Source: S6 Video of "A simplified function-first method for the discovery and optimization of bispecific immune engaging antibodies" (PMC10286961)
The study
The authors build a plasmid in which either binding arm of a bispecific T-cell engager (BiTE) can be swapped, produce the BiTEs in HEK293T cells, and test the unpurified supernatants on T cells mixed with tumour target cells. One arm binds a tumour antigen, the other binds CD3 on T cells.

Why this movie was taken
It belongs to a set comparing BiTEs that carry a standard CD3 arm (OKT3) or a new one (1E2) on different targets. Here the BiTE is CD19-1E2. About 10 000 expanded primary human T cells (unlabelled, phase contrast) and 2000 Raji cells (human B-cell line, CD19-positive, stable nuclear red fluorescent protein) were plated together with raw supernatant. Single panel, phase contrast with red overlay, taken in an Incucyte incubator microscope. Images hourly; printed clock runs from 0 to 2 d 18 h. Scale bar 400 µm; field 0.94 x 0.64 mm.

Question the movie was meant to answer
What happens to the number and arrangement of the red target cells, and to the unlabelled T cells, over time with this BiTE present?

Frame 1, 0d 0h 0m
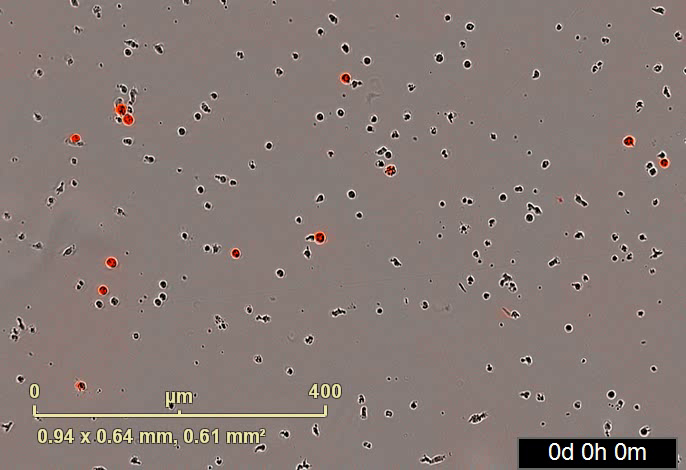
Two human lymphocyte populations share this well: Raji B-lymphoma cells, marked by a nuclear red fluorescent protein and carrying CD19, and unlabelled, previously expanded primary T cells. Few of these T cells would normally recognise Raji. The CD19-1E2 BiTE bypasses the T-cell receptor's antigen specificity by gripping CD19 with one arm and CD3 with the other. In other BiTE systems, bridging clusters CD3 at the contact, forms a cytolytic synapse and triggers perforin and granzyme release, then cytokine secretion and proliferation. The experiment tests whether the new 1E2 arm can do this from raw supernatant: killing should remove labelled nuclei, activation should make T cells cluster and multiply, and failure should let Raji, a fast-dividing line, expand.

At this moment the system is essentially unengaged. About a dozen Raji, mostly round with intact, bright nuclei, lie scattered among far more numerous, generally smaller T cells. Most T cells are single or in small groups; some are elongated or irregular, suggesting motility left over from expansion, though a few ragged or tiny bodies are probably dead cells or fragments. Several Raji already touch unlabelled cells, but one frame cannot separate BiTE-bridged synapses from chance contacts made during settling.

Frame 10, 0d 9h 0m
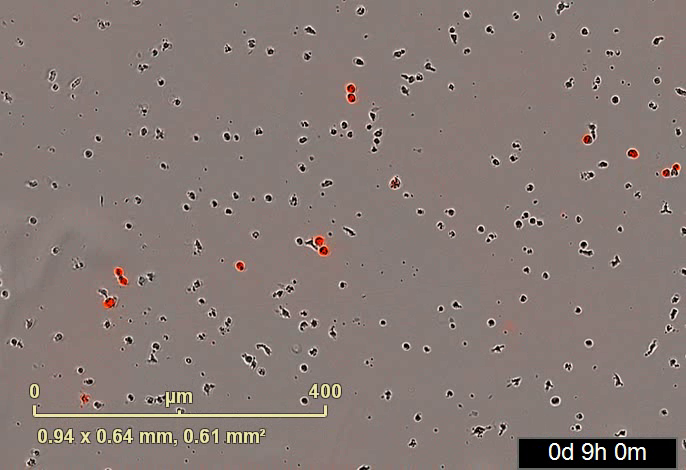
Raji are still proliferating, so any BiTE-driven killing has not yet outpaced division. Five single labelled cells have been replaced by close pairs of bright nuclei, at different times from about 2 h to 8 h. With no other labelled cell seen arriving to explain them, these are most likely sister cells, as expected from an unsynchronised, fast-cycling lymphoma line.

The intact count rises only slightly, to about 12, because the early Raji–T cell cluster and a neighbouring Raji shifted position in the first hours and are no longer in view. They may have drifted out rather than died. Two speckled, faint Raji, already abnormal at the start, stay dim and are probably dead or dying, so they are weak evidence for BiTE activity.

T cells keep changing position and shape but form no large clusters. Some now touch Raji, including one daughter pair and one Raji with an irregular outline. These could be early synapses, but intact nuclei give no sign yet of effective killing there.

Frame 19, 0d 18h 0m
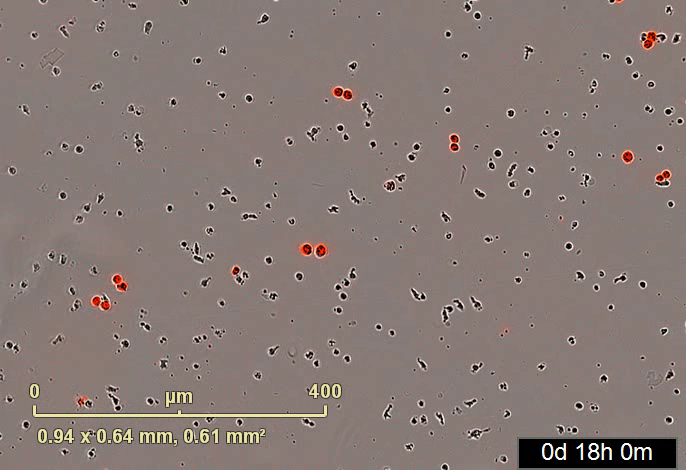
Raji are still dividing with little restraint from the BiTE. Between 16 and 18 h, two single Raji, one at the lower left and one that had travelled well over 100 µm before settling, were each replaced by a close pair, most likely daughters. The central pair has become larger and rounder, probably growing toward another division. Intact nuclei rise from 12 to about 16, but at least two sit in a new Raji–T cell cluster that probably moved in from outside the field.

T cells touched the central pair repeatedly, then left it intact, so contact alone is not delivering a lethal hit. One isolated Raji may be an exception: it touched a T cell by 10 h, shrank from about 15 h, and now lies compact beside several T cells. Apoptosis following a BiTE-bridged synapse would fit, but its label persists and spontaneous death is possible.

T cells remain mostly dispersed, without the large clusters that strong activation often produces.

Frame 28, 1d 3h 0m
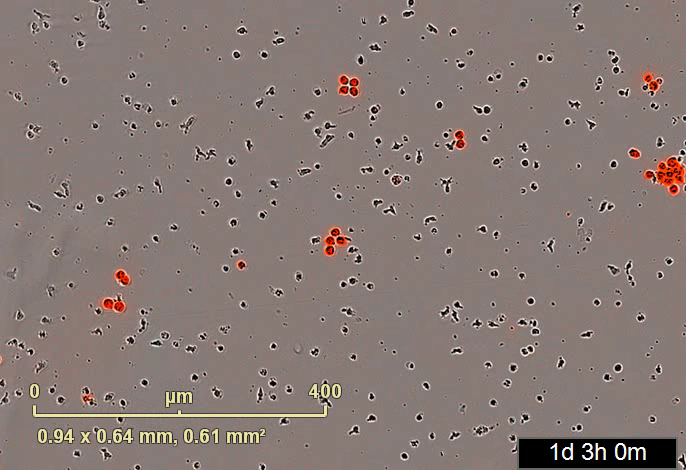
Raji are completing another round of division, so the BiTE is not stopping their cell cycle. The upper pair becomes three cells by 0d 23h and four by 1d 1h, so its sisters divide within about two hours of each other. The central pair, noted earlier as enlarging, shows about three nuclei by 0d 23h and a foursome by 1d 2h. These pairs had formed at about 8 h and 5 h, so one cycle takes roughly 15–18 h. Near the right edge, the enlarged single Raji had become a pair by 20 h, and these cells later separated.

The dense Raji mass at that edge appears between 1d 2h and 1d 3h, too fast for division. It probably drifted in, so the jump in labelled cells overstates local growth.

T cells touch the central foursome without clearing it. The upper-right group differs: two large Raji sit among three or four small, rounded unlabelled cells, probably T cells, and by 1d 3h one of the two has shrunk and dimmed. Killing after a BiTE-bridged synapse is possible, but spontaneous death would look the same. The compact Raji suspected of dying keeps its label, so its fate remains open. Many T cells are elongated or branched, suggesting motility; they remain dispersed, but have become about a quarter more numerous than on the first day, by division or arrival.

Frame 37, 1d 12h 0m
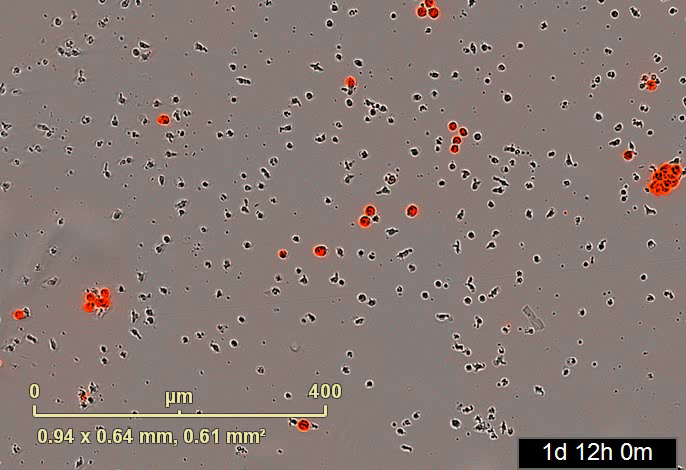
Raji are still dividing, but one group now shows real damage. One lower-left pair becomes four by 1d 6h, and the pair right of centre becomes three at 1d 9h and four by 1d 10h, each roughly 13–16 h after the pair formed. The central foursome instead scatters after 1d 3h into two singles and a pair, all apparently intact: weakly attached, drifting cells, not lost targets. The upper foursome probably splits the same way after 1d 10h, with T cells crowding its side at 1d 11h and gone again an hour later.

At the lower left, two neighbouring Raji groups merge at about 1d 9h. T cells then gather on the clump, whose outline becomes ragged by 1d 12h; one labelled cell probably leaves it. BiTE bridging could hold these cells together, though Raji also aggregate by themselves.

In the upper-right group, the first Raji is a small, dim remnant by about 1d 6h, and by 1d 12h the second is fading too. The small rounded cells around them hold the same places hour after hour, unlike roaming T cells, so they may be firmly bound or dead themselves. This is the best candidate for killing so far. The dense right-hand mass persists. T cells stay dispersed but now number about one and a half times their first-day level, which suggests proliferation, although arrivals are not excluded.

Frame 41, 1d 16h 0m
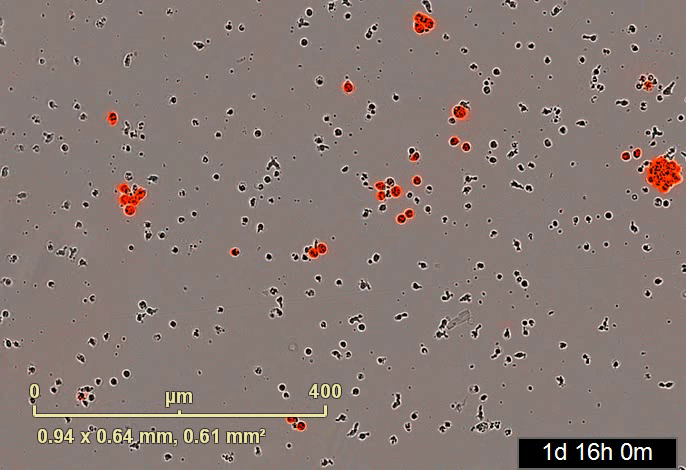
Raji division continues across the field, so BiTE-bridged killing remains too weak or rare to hold the lymphoma back. The single Raji near the bottom becomes a pair by 1d 13h, the central pair becomes three by 1d 14h, and two singles near it are close pairs by 1d 16h. All are probably daughters with intact, bright nuclei. A large labelled body travelling in from the upper right is an arrival, not local growth.

The lower-left clump probably moved about 90 µm within an hour, opened into a chain by 1d 14h, then compacted again. T cells mostly left it, crowded around it at 1d 15h and thinned out again while its Raji stayed bright. Its earlier ragged outline therefore probably reflected loose packing and passing T cells rather than damage.

The upper-right group is the exception. Its second Raji has turned speckled, and the group now carries little more than a third of the label it had at 0d 23h, with the same rounded cells fixed around it. Two Raji have therefore most likely died there over more than half a day, in company that fits T-cell killing but does not prove it. The slow fading also shows that a bright cell vanishing within an hour has more likely moved than died. T cells elsewhere form no large clusters and stay above their first-day number.

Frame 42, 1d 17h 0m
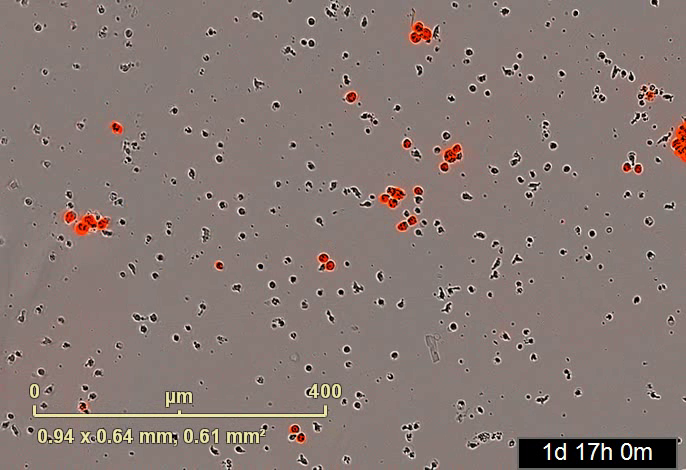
Raji remain intact and are still probably dividing, with no new sign of BiTE-driven loss. The central trio becomes a tight group of about four bright nuclei, most likely because one cell divided, although overlap could have hidden a nucleus earlier.

Most other changes are rearrangement. The large labelled body that came in from the upper right reaches the two nearby Raji and joins them in one cluster, so that growth is aggregation. The dense right-hand mass moves partly out of view while the pair beside it stays put. Its lost label is therefore departure, not killing, and its intact movement suggests loosely anchored, cohesive Raji. The lower-left clump shifts again and loosens into a chain, still bright.

An elongated T cell now bridges the right-hand pair, and others touch the upper group, but these targets look undamaged. These could be early synapses or passing contacts. Only the upper-right group still shows broken, weak label among T cells, with no further clearance this hour. T cells elsewhere remain dispersed.

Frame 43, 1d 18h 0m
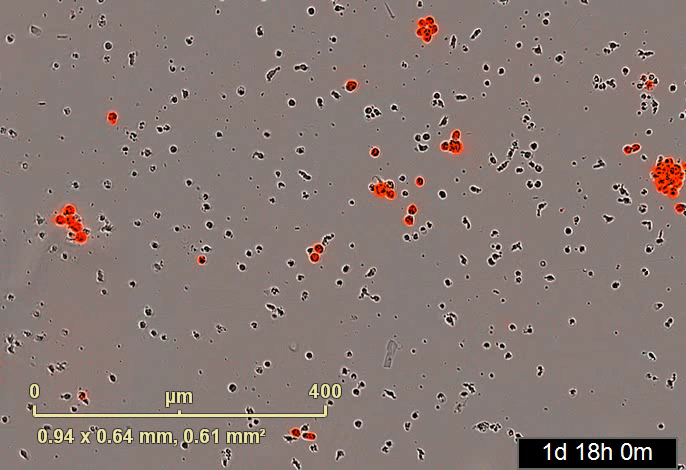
Raji keep growing as cohesive, intact groups, and BiTE-driven killing still does not show at the population level. The dense right-hand mass returns almost whole, with many bright nuclei packed into a rounded cluster about 50 µm across, which confirms that its earlier loss of label was drift out of view. Its return is not growth either.

The upper group goes from about four nuclei to six or seven in a rosette. Near-synchronous division of related cells is plausible, roughly 16 h after that lineage's last round, but flattening of a stacked cluster could also expose hidden nuclei.

The elongated T cell has left the right-hand pair, whose two Raji stay bright and now press together, so that contact was probably passing or non-lethal. T cells now touch the lower central pair without visible damage. Only the upper-right group keeps weak, broken label among T cells, and it clears no further. Other T cells change shape and neighbours but remain dispersed, with no clear expansion.

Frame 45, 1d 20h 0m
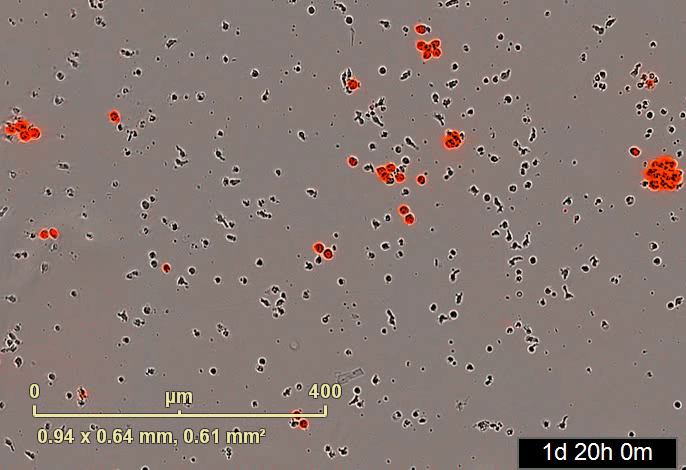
Raji stay viable and loosely cohesive, their groups breaking up and re-forming faster than T cells damage them. The lower-left clump compacts by 1d 19h; an hour later a bright pair occupies its place, while a larger group lies about 140 µm away toward the upper left. Most likely the clump shed the pair and moved, showing how weakly it is anchored. The upper rosette opens into about five intact nuclei plus a separated cell, which strengthens the case that this lineage exceeds four cells, though not the timing of division.

The right-hand pair is now one cell. Its partner may have joined the nearby dense mass, so this is not good evidence of killing; one of the lower central pair is partly hidden by the scale bar.

T cells now press against the upper single Raji, a possible early synapse, but its label remains bright. The upper-right group still holds broken label. T cells elsewhere form only small, shifting groups, with no clear expansion.

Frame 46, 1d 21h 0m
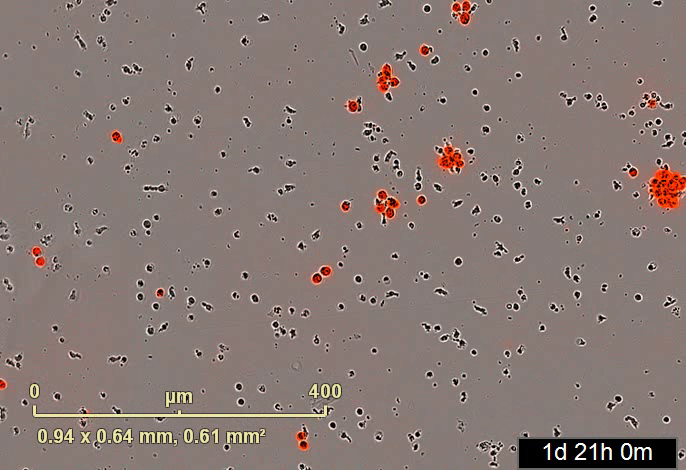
Raji remain bright and keep regrouping, but T cells now hold closer to some of them. Several T cells ring the compact cluster right of centre as it loosens to show about six intact nuclei, and others stay pressed against the upper single Raji for a second hour. BiTE-bridged synapses would fit, yet neither target has lost label, so if CD3 is being engaged, it is not yet delivering effective killing.

The net change in Raji is mostly traffic. The whole view has shifted by about 28 µm, which probably brought in the new group at the top edge. The upper rosette has probably slid a further 50–60 µm sideways intact. The far-left clump is gone, most likely drifted out. The pair below the central group is also missing; without debris, joining a neighbouring cluster is likelier than lysis, though unproven.

The upper-right group keeps its broken label, and T cells elsewhere remain dispersed.

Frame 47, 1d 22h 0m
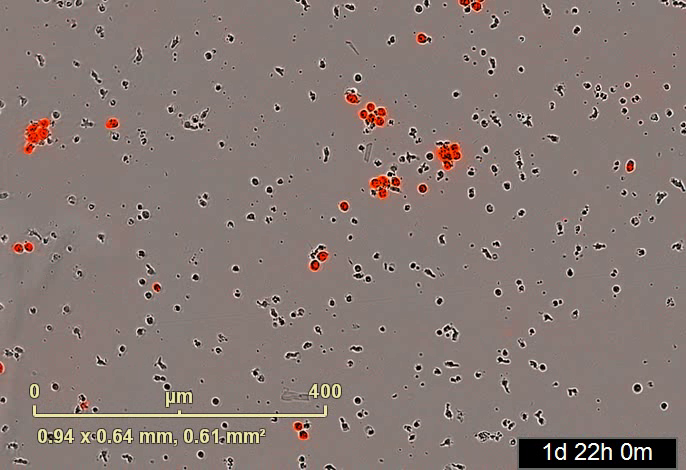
Raji are still surviving as mobile, cohesive groups, and this hour's largest losses of label are better explained by traffic than by BiTE-driven killing. The dense right-hand mass is gone, but lysis of so many bright cells within an hour should leave labelled debris, and it has drifted out and back before. A bright clump reappears at the far left, possibly the one that went missing there. The upper rosette has moved roughly 50 µm and spread into about six intact nuclei.

The upper-right group, with its speckled Raji, has also disappeared. Its fixed ring of small rounded cells went with it, while a separate knot of unlabelled cells close by stayed in place. The group therefore most likely detached as a unit; final clearance of the label alone would have left the ring behind. Its Raji had already lost most of their label, so this remains the best killing candidate, but its end is not seen here.

The Raji left beside the former mass is now enlarged and oval, perhaps preparing to divide. T cells still press on the upper single Raji and now touch the central pair, yet both targets stay bright. T cells elsewhere remain dispersed.

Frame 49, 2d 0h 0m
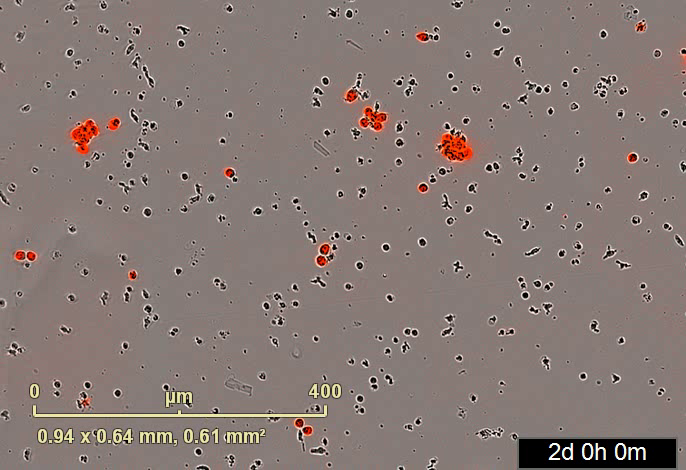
Raji still survive and aggregate more than BiTE-armed T cells remove them. The central group moves next to the larger cluster right of centre by 1d 23h. By 2d 0h the two form one bright, compact mass, so one fewer group is fusion, not killing. Raji often clump unaided, so cohesion alone does not show BiTE bridging.

Traffic explains most other changes. The far-left clump vanishes for an hour and returns intact beside its former single neighbour, while the top-edge group leaves. One isolated Raji travels about 150 µm leftward over two hours and ends up touching a small unlabelled cell, probably a T cell. The enlarged right-hand Raji becomes rounder but has not divided; mitotic rounding is possible.

T cells stay on the upper single Raji, yet its label persists after several hours, arguing against rapid killing there. A speckled body with broken label appears near the upper right corner at 1d 23h, without T cells around it. It closely resembles the faded Raji of the lost upper-right group and is probably that remnant, detached and carried about 120 µm, rather than a new death. T cells elsewhere remain in small, shifting groups without large clusters.

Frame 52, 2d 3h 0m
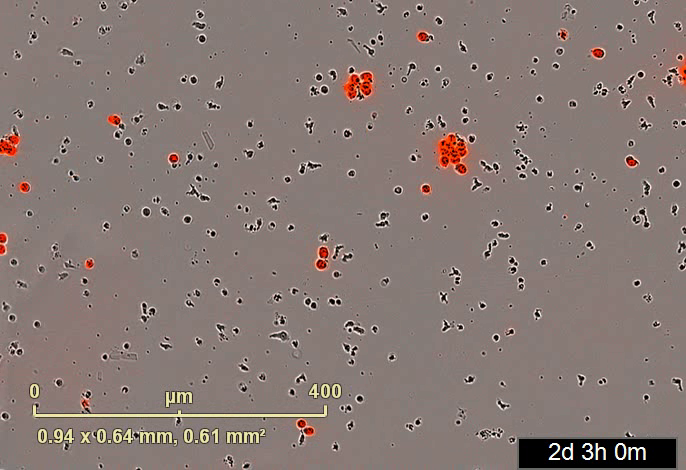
Raji still outlast the T cells they meet. The upper single Raji, pressed for hours and ringed by about five T cells at 2d 2h, keeps its label; by 2d 3h it no longer stands apart, and the rosette beside it sits in a compact group. It most likely joined, with no labelled debris to suggest lysis, but overlapping nuclei prevent proof. At the bottom, an elongated T cell presses on a Raji pair in every frame, and both nuclei stay bright. The mass right of centre loosens to show about ten or more bright nuclei, so its compactness hid living cells rather than dying ones.

A dense, bright mass re-enters at the right edge by 2d 1h, higher than the one that disappeared there, and slips out again. It is probably the same mass, which supports departure rather than killing.

T cells crowd the far-left clump from 2d 1h to 2d 2h, perhaps BiTE-assisted, but it stays bright as it slides partly out of view. The travelling Raji loses its unlabelled partner and remains round and bright, making that contact non-lethal so far. Leftward drift of several Raji and inert debris points to fluid flow, not directed migration.

The right-hand Raji becomes oval without dividing, weakening the mitotic-rounding idea. T cells remain dispersed.

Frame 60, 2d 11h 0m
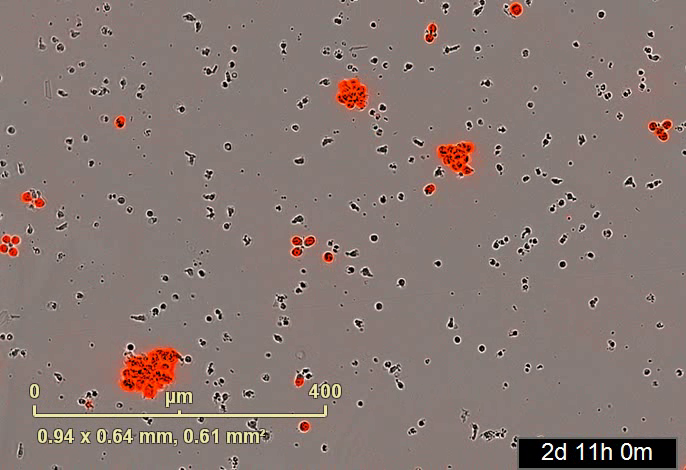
Raji are still dividing through contacts with T cells, so the 1E2 arm shows no effective killing by now. The central pair becomes three by 2d 6h and four by 2d 9h; one cell later separates intact. The left-edge group shows three nuclei at 2d 8h and four at 2d 9h, probably also by division, though part of it had been outside the view. The single near the top becomes a close pair or trio by 2d 10h. The upper rosette packs more tightly and holds more visible nuclei, fitting growth plus aggregation.

The bottom pair gives the clearest test of contact. Up to about four elongated T cells press on it from 2d 5h to 2d 8h, yet both Raji stay bright and have separated intact by 2d 11h, one still held by T cells.

The huge lower-left mass, about 75 µm across, appears between 2d 10h and 2d 11h, so it must have drifted in; the right-hand trio also enters from the edge. Their intact, bright nuclei reveal survival, but not local growth rate.

The travelling Raji probably joins another single at the far left by 2d 7h, where T cells wedge against the pair without removing its label. The small Raji beside it is the compact cell suspected of dying since the first day; it slides out at the left edge by 2d 9h, still bright, so it neither died nor divided in about 56 h. The oval right-hand Raji also disappears, with no attack seen. T cells remain dispersed.

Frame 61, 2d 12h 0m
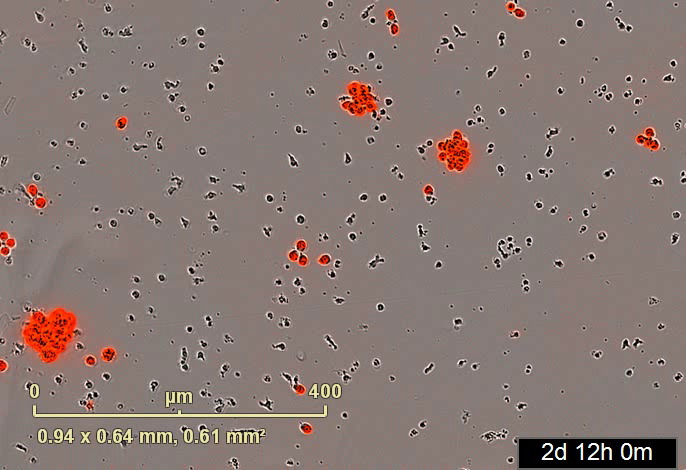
Raji remain viable and cohesive, with one more probable division and no new sign of effective BiTE-driven killing. The large round single near the upper right edge becomes a close pair, most likely daughters, although a neighbour could have entered from outside. The huge lower-left mass travels about 140 µm yet stays bright and nearly whole, so cell–cell adhesion holds it together better than anything anchors it to the plate.

Two labelled singles now lie just behind the mass; it may have shed them, or they drifted in. The larger has a speckled, rough outline, a possible early sign of death, but no T cell is attached. T cells shift from between the far-left pair to its side, leaving both targets bright and rounded: another contact without visible killing.

A loose T-cell group right of centre tightens around no labelled target, so it is weak evidence of activation. Other T cells stay dispersed.

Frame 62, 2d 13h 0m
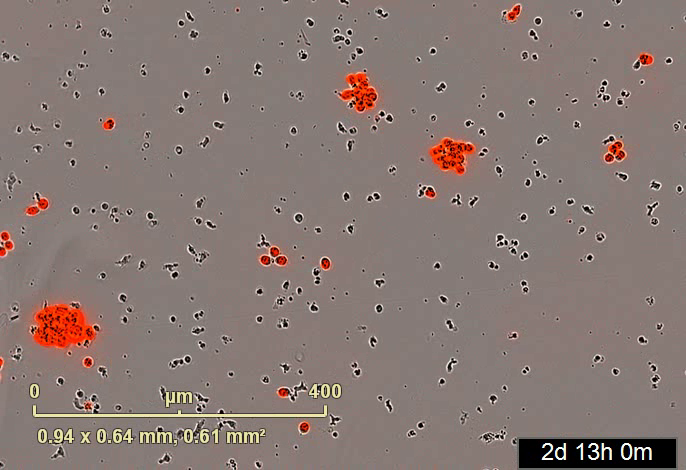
Raji still aggregate without visible loss to the BiTE-armed T cells. The huge lower-left mass becomes broader and takes on a labelled cell at its edge. This is most likely the larger, rough-looking single that lay nearby, now missing from its old place, so the earlier hint that it was dying is weakened. Several unlabelled cells touch the rim of the mass, but its label remains bright, with no sign of erosion.

T cells now touch the central trio and the right-hand group of about four, and one still presses on the far-left pair, where one Raji has become oval. All these targets stay bright, so the contacts show no killing yet. The pair near the top has disappeared; it may have left the field or joined the upper cluster, and no labelled debris marks lysis.

The T-cell group right of centre loosens into two knots, but its five or six cells stay close together. It still holds no labelled target, so this could be homotypic T-cell adhesion, possibly a weak sign of activation, or simple crowding.

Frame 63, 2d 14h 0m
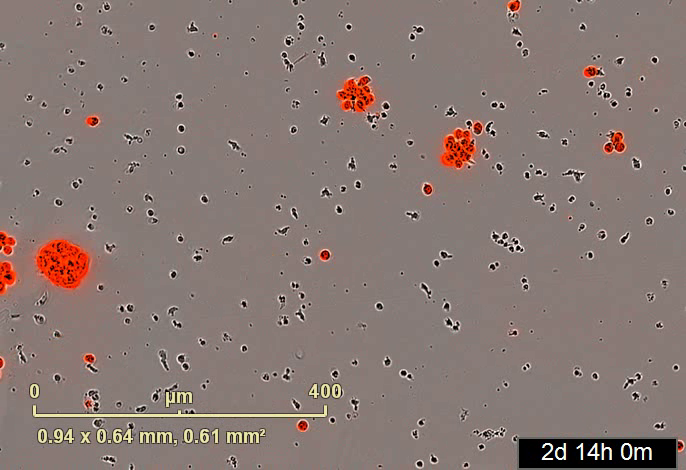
Raji still hold together as living aggregates, and T cells still show no effective killing. The huge lower-left mass moves about 85 µm without breaking up and tightens from a lobed shape into a smooth, round body about 75 µm across. Its bright, densely packed label and clean rim fit adhesion between Raji pulling the clump toward a sphere, probably through the β2 integrins that bind leukocytes to their own kind (PMC10886500). The unlabelled cells on its edge at 2d 13h are gone, so those contacts were neither stable nor visibly damaging.

The central trio and the far-left pair vanish within the hour. With no labelled debris left behind, displacement is likelier than lysis; the second group now at the left edge could include some of these cells or be newly arrived. One of the two bottom Raji, pressed by elongated T cells for hours, also disappears. An hour earlier it was still bright and oval, and dying Raji here fade over many hours, so it was more likely carried off than lysed, though its end was not seen.

The single below the right-of-centre mass sheds its T-cell neighbours and stays bright, another non-lethal contact. The unlabelled group right of centre draws together again without a labelled target. Other T cells remain dispersed.

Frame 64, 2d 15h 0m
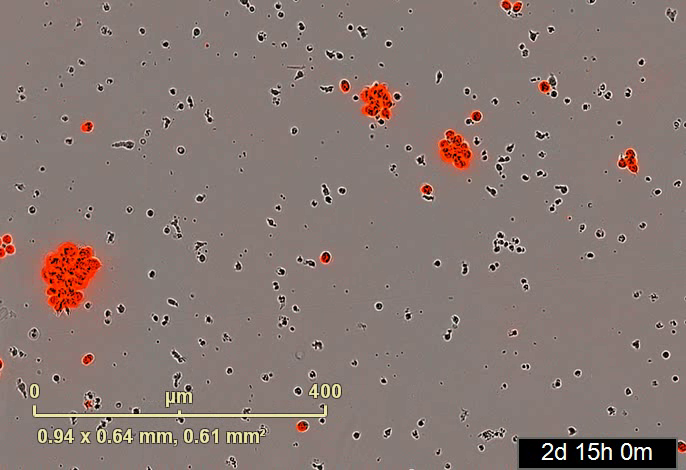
Raji aggregates are still exchanging living cells, and T cells show no effective killing. The huge lower-left mass loses its smooth outline and gains a lobe of several bright cells, stretching to nearly 100 µm, as the lower of the two left-edge groups disappears. That group most likely fused with it, so its loss is not lysis. The return to a lobed shape weakens my earlier idea that adhesion was steadily rounding the mass. Spiky unlabelled cells, probably T cells, now touch its new tip, with no label lost there yet.

A Raji now stands clear of the right-of-centre mass it was touching, and another appears beside the upper cluster, perhaps shed from it. The single at the top edge becomes a pair, by division or arrival.

The small Raji below the huge mass loses its T-cell contact but stays bright and oval: another non-lethal encounter. T cells again touch the single below the right-of-centre mass without visible damage, and elsewhere remain dispersed, without clear expansion.

